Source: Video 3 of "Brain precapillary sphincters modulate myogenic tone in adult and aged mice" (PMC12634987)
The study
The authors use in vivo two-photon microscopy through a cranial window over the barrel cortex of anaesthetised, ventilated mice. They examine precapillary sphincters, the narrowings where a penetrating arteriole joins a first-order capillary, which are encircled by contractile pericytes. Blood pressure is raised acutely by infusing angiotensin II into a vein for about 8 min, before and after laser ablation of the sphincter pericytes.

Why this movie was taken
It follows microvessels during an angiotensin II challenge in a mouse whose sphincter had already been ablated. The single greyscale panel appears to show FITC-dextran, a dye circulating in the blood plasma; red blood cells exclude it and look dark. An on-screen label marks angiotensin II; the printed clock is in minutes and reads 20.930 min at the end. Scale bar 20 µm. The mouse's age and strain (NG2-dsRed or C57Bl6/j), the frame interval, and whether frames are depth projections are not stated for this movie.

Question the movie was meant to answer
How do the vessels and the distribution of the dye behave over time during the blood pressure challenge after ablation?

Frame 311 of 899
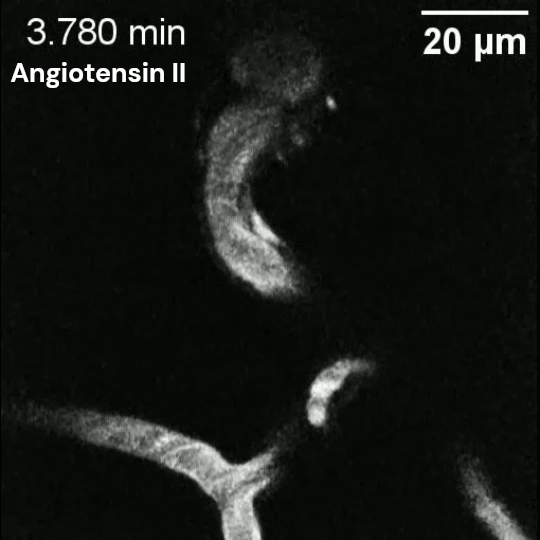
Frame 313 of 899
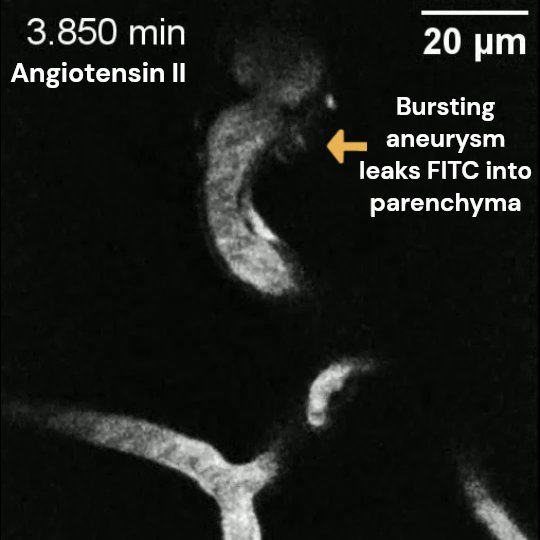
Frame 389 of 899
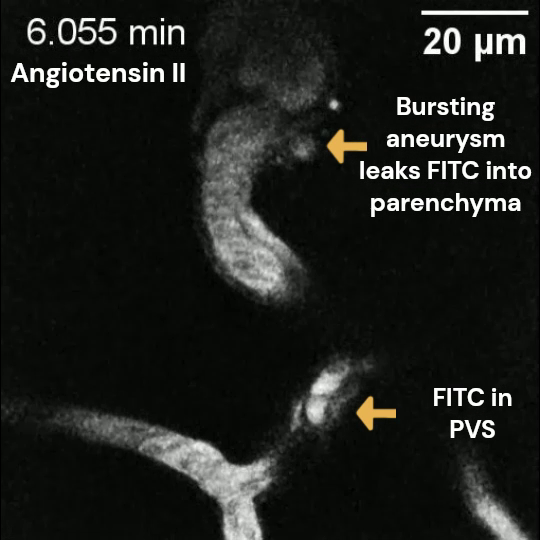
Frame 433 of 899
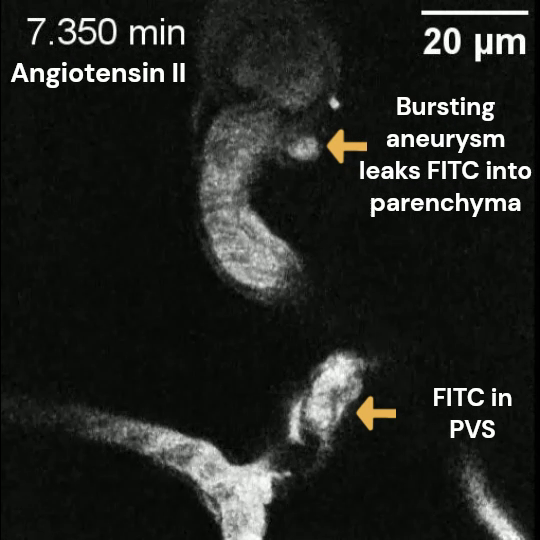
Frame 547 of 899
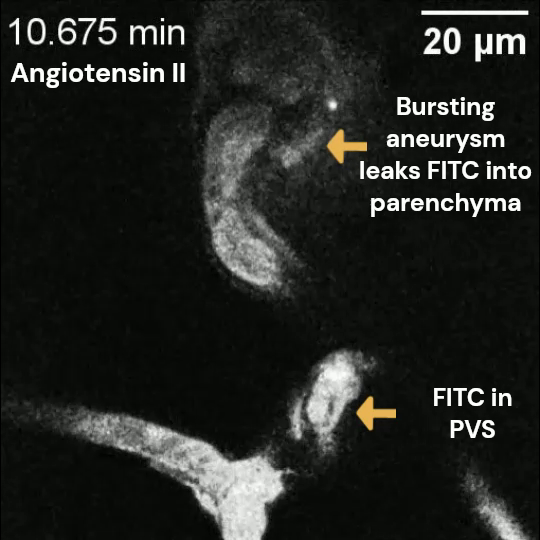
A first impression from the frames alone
Plasma dye enters the perivascular space minutes before the lesion bursts into parenchyma. Frames show a faint sheath around the arteriole from about 4.3-4.6 min and dye beside the downstream segment by about 5.5-6.06 min. Tissue haze follows only at about 9.2-9.3 min, when the bleb collapses. The authors' 'bursting aneurysm leaks into parenchyma' label appears at 3.85 min, long before any visible parenchymal dye. Inference: there are two barrier failures, a slow leak confined by the perivascular boundary and a later breach of that boundary. The entry site is unresolved: it could be one leak at the lesion tracking both ways along the vessels, or a second leak downstream.

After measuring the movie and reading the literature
Leaked dye lines vessels before flooding brain tissue
In one mouse whose brain vessel had been damaged by a laser, raising blood pressure made leaking plasma dye gather along the outside of the vessels for about five minutes, with only a faint seep into tissue, before a sudden larger release into the tissue.

This rests on one movie of one mouse, discarded by the authors because it leaked. Three tests cannot be run here: no marker shows the perivascular boundary, no pressure trace accompanies the movie, and no unpressurised animal with the same lesion is shown. Two tests went against the reader. Tissue on the lesion side was not clean before the burst: it rose 0.6-0.9 grey levels at 5-6 min and 2-3 by 7-9 min, nearly flat with distance and almost absent on the left. And no orderly front links the lesion to the downstream dye.

The order itself holds. After the angiotensin II label at 3.71 min, a sheath brightens around the penetrating arteriole: 7 of 7 upper-left sectors at 4.1-4.5 min and 7 of 7 others at 5.1-6.2 min. It is not lumen drifting into view: the rim lies about 6 um outside the lumen edge, lumen width is steady while it grows, and in-plane drift is small. None of 300 empty boxes gave a false onset. The bleb brightens from 4.9 min, the downstream segment from 5.3 min, the fork from 6.1 min. 

The burst at 9.08-9.13 min is abrupt. The bleb drop ranks first of 357 steps, and the largest tissue rise in the movie follows over the next few frames. The bleb dims without shrinking, so 'collapse' is the wrong word. The movie's label announces parenchymal leakage about five minutes earlier. Leakage itself predates the challenge: spots at the lesion and a streak along the first-order capillary are already there, as Supplementary Fig. 1b marks after ablation.

The best reading is a mostly contained leak with a slow seep, followed by a sudden larger release. That two-phase order is seen; calling the failed boundary perivascular is inference, and rupture of the bleb's own wall would look similar. Whether there was one leak or two is open. Downstream dye starts mid-segment, spreads outward, and is as bright as plasma, which favours a second site; the connecting stretch is out of plane, which keeps a single site possible.

The arteriolar sheath is about 90% gone at the end while downstream dye keeps 86% of its peak, so endpoint images underreport the arteriolar route.

The paper reports perivascular leakage without order or timing in what I read; Figs 1-5 do not show it. Laser rupture is known to send plasma into tissue within seconds, and the glia limitans to hold back dextran. This is a real but single new case of a known kind.

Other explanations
1. Second leak downstream (about 40%). FOR: dye first appears mid-segment (5.28 min) and reaches the bands on either side later (6.83 above, 5.95 below); the gap above lights up later still; plateaus of 130-148 exceed the first-order lumen box (about 100), as undiluted plasma would. AGAINST: much of the connecting stretch is out of plane, downstream starts after the lesion, and a streak along the first-order capillary predates the challenge. 
2. One continuous leak with no second failure; tissue dye merely dilute and detected late (about 12%). FOR: the 2-3 level seep from 5-6 min. AGAINST: the burst is the largest single step of 357 and the tissue rise is over eight times any earlier one. 
3. Rupture of the aneurysm or vessel wall at 9.1 min rather than of an outer boundary: not excluded, since the bleb wall cannot be identified and bleb area does not shrink. It changes the mechanism, not the order. 
4. Arteriole lumen shifted into focus (about 3%). AGAINST: separate rim, unchanged width, small in-plane drift, washout with a stable lumen. Small axial drift cannot be measured. 
5. Brightness change: background rose 7.8 to 11.8. AGAINST: subtracted; no onset in 300 empty boxes.

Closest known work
Nearest: PMC12634987 (source; opened). Same event: leakage along vessels and a labelled burst. Left as new: the measured order, the abrupt second release, the arteriolar sheath and its faster clearance, in one mouse. 
PMC3197572 (opened, passages): laser rupture of penetrating arterioles sends plasma into parenchyma within seconds (119 um wide at 3 s). Same: laser-injured wall, plasma in tissue. Differs: immediate entry; no perivascular phase in the passages read. 
PMC9205398 (opened, passages): optical pericyte ablation; off-target damage gives immediate leak or microbleed. Differs: no pressure challenge or sequence. 
PMC12504616 (opened, passages): glia limitans restrains 10 kDa dextran given into CSF. Same: an outer barrier. Differs: no vascular leak or breach. 
PMC11291892 (opened, passages): 70 kDa dextran given into CSF labels periarterial spaces; tracer enters from CSF, not from the vessel. 
PMC10931628 (abstract only): topical dextran accumulates around penetrating arterioles.

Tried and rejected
Focus or drift artefact: not supported. First downstream box caught the arrow overlay and was replaced. Frame 603 jump is text removal. Strict confinement before the burst: rejected, faint lesion-side rise from 5-6 min. Tracing one leak down the first-order capillary: no orderly front, so the single-leak probability was lowered. Bleb collapse: it dims without shrinking. Replication: four other movies, none suitable. Literature searches found no matching time course; they cover titles and abstracts only. Labels cover most right-hand tissue, so haze extent was not measured.

